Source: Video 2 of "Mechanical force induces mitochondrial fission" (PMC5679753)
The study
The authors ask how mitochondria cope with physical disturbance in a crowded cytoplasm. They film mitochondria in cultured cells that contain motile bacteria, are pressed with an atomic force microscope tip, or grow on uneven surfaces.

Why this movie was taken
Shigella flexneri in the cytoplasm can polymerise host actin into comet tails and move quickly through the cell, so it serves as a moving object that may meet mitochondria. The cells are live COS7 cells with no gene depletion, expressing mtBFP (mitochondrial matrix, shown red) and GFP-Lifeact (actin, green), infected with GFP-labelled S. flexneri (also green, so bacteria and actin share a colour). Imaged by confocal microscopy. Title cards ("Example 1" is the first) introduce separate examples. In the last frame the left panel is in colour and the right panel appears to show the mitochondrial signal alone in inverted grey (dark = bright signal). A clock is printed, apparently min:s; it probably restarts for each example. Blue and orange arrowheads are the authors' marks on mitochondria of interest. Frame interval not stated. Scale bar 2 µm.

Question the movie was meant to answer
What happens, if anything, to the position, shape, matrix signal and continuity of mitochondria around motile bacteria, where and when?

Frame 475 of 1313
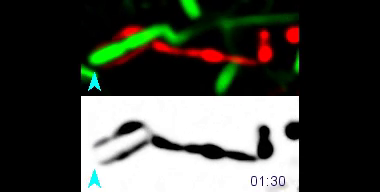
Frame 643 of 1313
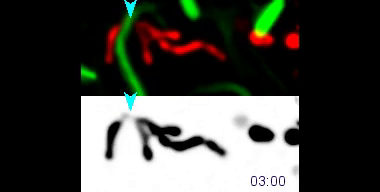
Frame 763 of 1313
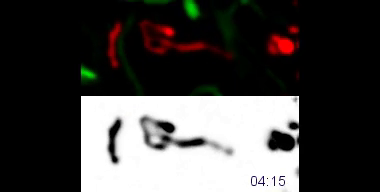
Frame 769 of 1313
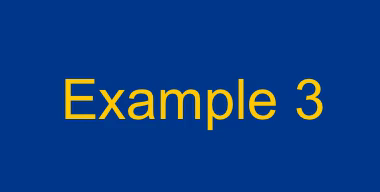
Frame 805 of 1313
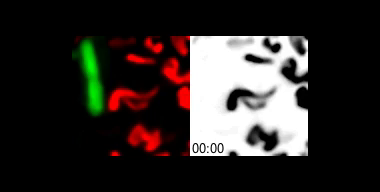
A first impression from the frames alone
The actin tail left behind, rather than the bacterium, lies at the site of a late cut. Seen: the bacterium has left by about 02:45, yet the bridge joining the strands still lies across the dense tail. It thins there and loses its matrix thread around 03:05. The strands then part as independent pieces. Inference: a stationary comet tail may hold the bridge bent and stretched, or supply actin at a constriction site. Actin is known from other work to promote mitochondrial constriction. The tail could thus prolong the insult beyond the passage and contribute to the lag before separation.

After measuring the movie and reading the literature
Late mitochondrial cut lies across a fading tail
A thin mitochondrial bridge broke where a bacterium had passed while the leftover actin tail still lay there, but in six other crossings the bridge broke when the tail had faded to about a third or less, so the tail may simply mark the path.

What cannot be answered comes first: nobody removed a tail, measured contact in z, or imaged DRP1 in this event. Whether the tail has any causal role is untested.

What is seen is sound. In Example 2 a bacterium splits a mitochondrion into two strands joined by a faint bridge. It clears the crossing at about 02:25-02:30 and the tail stays put. The bridge holds at 31-37 grey levels until 03:00, then drops to 3-4 in one 5 s step, with the tail at no more than half its saturated start. A second measure agrees. The bridge does not thin under the tail; it was already thin. It breaks at the tail's margin, leaving a stub over the tail.

A tail records the bacterium's route, so any late cut at a crossing tends to lie on it. The informative question is whether the break depends on a dense tail. In 6 of 7 post-passage bridges measured in Videos 2, 4, 5 and 15, the tail had faded to about a third or less when the bridge was lost; the target is the seventh. In Video 2 the longest delay, about 85 s, belongs to the faintest tail. The authors report no division in 50 of 50 DRP1-knockout cases, and division in 16 of 17 AFM touchdowns under cytochalasin D. In one stretch of the knockout movie tails lie over thinned tubules without cutting them, by eye.

Several measurements cut the other way. No crossing was wholly free of tail before its break. The authors' mark in Example 3 is earlier than mine, with the tail at 48%. In Example 2 and Video 15 example 9 the break lies beside the tail with a stub across it, which a strut could produce. Fading Lifeact may not mean lost stiffness, and cytochalasin was never tested on bacterial crossings.

The best account, at about 70%, remains the authors': the passage constricts the tubule and DRP1 acts after a variable delay. That DRP1 made this cut is inference. A strut role is left at about 13-15%.

Fig 1B shows this event, with the tail visible and unremarked; Figs 4 and 5 add the actin, ER and MFF tests. The nearest other paper opened, PMC10998583, shows that sustained pulling promotes mitochondrial division. Only the tail-as-strut idea would be new, and it has no direct support here.

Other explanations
A. Stationary tail props the bridge bent and stretched (about 15%). For: strands stay apart around a fixed tail, and the free limb folds as the bridge goes; in ex 2 and Video 15 ex 9 (2 of 2 resolved) the break is beside the tail with a stub left over it, as a strut edge might give. Against: no further thinning under the tail, most breaks occur with weak tails. Contact in z unknown. B. Tail supplies actin for constriction (about 4%). For: actin promotes constriction elsewhere (PMC5056443). Against: tail signal only declines here, and the break is beside it; INF2 and cytochalasin results. C. Passive tearing by tension or by the right strand's movement at 03:05 (about 8%). For: abrupt loss coincides with folding, and order within 5 s is unresolved. Against: DRP1-KO tubules recover 50/50. D. Matrix loss or focus change without scission (about 3%). For: no membrane marker, and the paper shows matrix-free tubules can stay connected when MFF is overexpressed (Fig 5G). Against: the pieces move apart and the gap stays at 2-4.

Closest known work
PMC5679753 (opened; source and nearest): same event, same delayed division after passage; it does not consider the tail and argues against an actin requirement. What is left as new is only the untested idea that a residual tail prolongs the strain. PMC10998583 (passages opened): pulling force drives DRP1/MFF fission of thin tubules, sustained force more than transient; same force logic, no bacterial tail. PMC5056443 (passages opened): focal actin assembly on mitochondria precedes constriction and fission; here actin is disassembling and belongs to a bacterial tail. PMC4755738, PMC11076292 (search abstracts only): actin and Drp1 maturation; actin waves and comet tails on mitochondria themselves. No paper on a residual bacterial tail prolonging mitochondrial constriction was found in seven searches.

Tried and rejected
Tail at the cut site in ex 1, 3, 4 was first contaminated by arrowhead green; redone beside the arrows. Pixel at the bridge minimum after frame 655 hit arrow pixels, so the row-20 tail profile was used. First bridge trace in ex 3/4 failed; replaced by connectivity, checked on ex 2. Ex 4 connectivity fluctuates 10-38, partly near the arrow; its 01:55 loss is 20 s later than the authors' mark. Ex 1 cut A loses connection by 00:25 with the bacterium still there, so it and ex 2's first cut are not post-passage and are excluded from the 7. Absolute tail values are not compared between examples (display gain). The DRP1-KO tail comparison is by eye and unmeasured.

